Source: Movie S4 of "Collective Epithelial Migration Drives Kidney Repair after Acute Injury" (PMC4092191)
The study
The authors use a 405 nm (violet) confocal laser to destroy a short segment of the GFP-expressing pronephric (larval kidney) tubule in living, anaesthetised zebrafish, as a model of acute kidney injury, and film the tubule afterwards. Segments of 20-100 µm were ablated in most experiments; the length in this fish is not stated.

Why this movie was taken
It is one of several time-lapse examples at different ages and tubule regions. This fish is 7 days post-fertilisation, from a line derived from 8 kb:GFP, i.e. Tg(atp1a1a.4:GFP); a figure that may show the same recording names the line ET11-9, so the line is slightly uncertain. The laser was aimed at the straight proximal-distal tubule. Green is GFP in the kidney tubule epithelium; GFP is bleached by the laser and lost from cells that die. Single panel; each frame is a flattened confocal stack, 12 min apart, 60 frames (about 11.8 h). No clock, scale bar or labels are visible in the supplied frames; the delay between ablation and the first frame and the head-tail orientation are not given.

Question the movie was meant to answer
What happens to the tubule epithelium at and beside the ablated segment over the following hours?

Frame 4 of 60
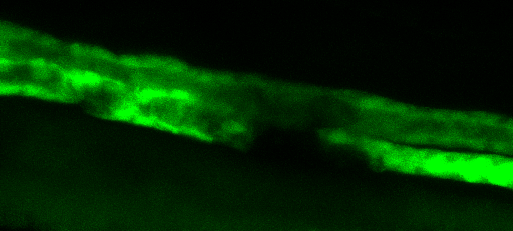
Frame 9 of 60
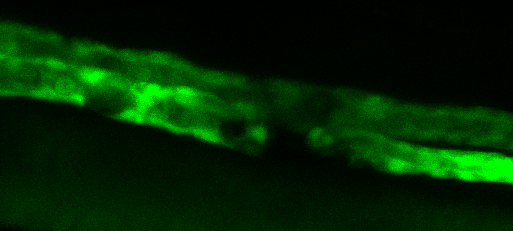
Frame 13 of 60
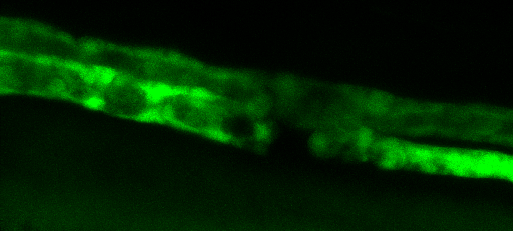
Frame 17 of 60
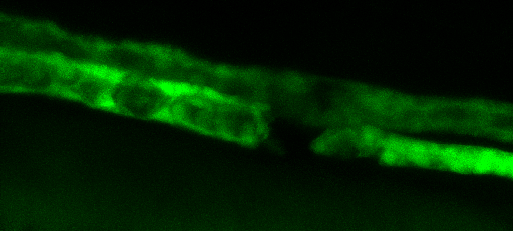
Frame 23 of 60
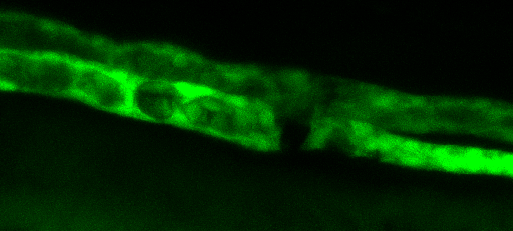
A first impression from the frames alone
Two different partitions: the one ahead of the pocket splits while a second closes behind it. Seen: in frames 4-11 a GFP-rich bridge lies on the wound side of the dark pocket. In frames 12-17 it separates into an upper and a lower wedge, and the upper wedge stays ahead of the pocket. Behind the pocket, a separate pair of bright patches on opposite walls (frames 9-17) move toward the wound, approach each other across the lumen and join into a column by frames 19-21. This is the column that persists. The earlier notes treated both as one bridge that thinned and then thickened, which should be corrected: the epithelium opens one barrier and builds another one chamber farther back. Inference: cells may be sealing the lumen in sequence behind the injury, perhaps to isolate damaged tissue or resist pressure. Alternatively, swollen GFP-poor cells or chambers may simply squeeze the GFP-rich cells between them. Temporary plugging of a tubule lumen by its own wall cells during repair would be unusual, and the background does not mention it.

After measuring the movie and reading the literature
Two separate cell bands beside an injured tubule
In one young zebrafish, one bright band of cells across an injured kidney tubule thins while a second band about 23 micrometres farther from the wound thickens and lasts for hours; the cause is untested, but squeezing between swollen stretches of a blocked tubule is the likeliest.

The tests that would decide the cause (single z-planes, luminal dye, an apical marker) cannot be run here. What follows is one event in 1 of 5 time-lapse movies examined.

The first reader's correction is right: two bright bands cross the injured tubule. Straightened, they form two separate, nearly parallel tracks, about 57 px or 23 µm apart, moving towards the wound at about 6.5 µm/h (scale from Fig 2C). This is close to the reported 7.4 µm/h migration, so the bands probably move with the sheet.

Their brightness runs in opposite directions. The weakest point across the front band falls from 240 at frame 6 to 112 at frame 19, then partly recovers to 152 at frame 23. That across the rear band rises from about 125 at frames 12-13 to 236-244 at frames 23-26, while the gap between its patches falls from 12 px to none by frame 15. The contralateral tubule does not brighten, against a gain change.

Two words in the finding are too strong. The front band is not shown to open: it stays brighter than the pocket, though barely above the chamber ahead. The rear band is not shown to close an open lumen: a dim bridge was already there. The column later thins, tilts and fades by eye.

The paper cites this movie and S5 for obstructive dilatation behind a debris plug, and Fig 2C prints the chambers and column without comment. S5 develops one lasting partition between dilated chambers, but no paired sequence. S1 and S2 show none; S3 has a cavity without one. I therefore favour beading of a blocked tube, with wall cells gathered between chambers, at about 60%. One measurement counts against simple squeezing: the distance between the bands shrinks to 45-52 px as the rear column thickens, so the pocket did not lengthen. Tubule diameter was not measured.

Active sealing is unlikely but not excluded. The nearest published case is purse-string occlusion at the wound edge in embryos injured before 30-36 h, not seen in 2-day fish; here the column is about 60 µm behind the edge at 7 days and resolves. A rotation or focus effect in the flattened stack also remains possible.

What is left as new is the two-band sequence and its timing in one fish, a detail within dilatation the authors already report. Figs 4, 5 and S1-S3 were not opened.

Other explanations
1. Swollen or dying GFP-poor cells, or debris balls, pack the tube and bright cells fill the spaces (about 18%). For: round textured interiors. Against: pocket about 20 µm long; later an ordinary-looking lined tube. Debris may also fill chambers, so it overlaps with the best account.
2. Active sealing of the lumen behind the wound (about 8%). For: full-width lasting band; thickening while the pocket does not lengthen; purse-string occlusion is published for early pronephros. Against: that response was at the wound edge and absent in 2-day fish; here the column is about 150 px (about 60 µm) behind the edge at frame 20 and later disperses.
3. Rotation or focus change bringing near or far wall cells into the flattened stack (about 12%). For: no z-planes; a dim bridge was present before. Against: tracks over many hours, opposite trends in two bands about 23 µm apart, no matching change in the contralateral tubule.
4. One bridge seen twice: rejected by two simultaneous tracks.

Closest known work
Nearest: PMC4092191 (opened), the same movie. Same: obstructive dilatation, transient change, collective migration, and the column visible in Fig 2C. Left as new: only the two-band sequence and its timing, in one fish.
PMC6131511 (opened at keyword passages): laser injury before 30-36 hpf causes actomyosin purse-string occlusion of the pronephric lumen at the injured edge, with dilatation proximal to injury; later injuries are repaired by migration. Same organ and kind of injury; differs in age, position, irreversibility and absence in 2-day fish.
PMC3399848 (opened at keyword passages): obstruction and stretch in the pronephros; no partitions in the passages read.
PMC9455417 (opened; no match for lumen, dilat, obstruct, constrict). PMC9322613 (abstract opening only): migration after tubular injury.
Searches for septation, beading, bridges and occlusion gave nothing closer.

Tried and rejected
One bridge tracked twice: rejected. Gain change: rejected as main cause. The first bottleneck measure used wide windows that could route around the band through the chamber ahead; repeated with 11-px windows and compared with pocket and chambers, same trend. The rear mid-track at frame 8 (61) and its jump at frame 9 are seed artefacts and not used. S5 tracking after frame 21 not used. The front track after frame 20 lies in textured signal and is less certain. My earlier wording that the pocket 'grows' while it squeezes the rear band was not measured and is withdrawn; spacing in fact shrinks.

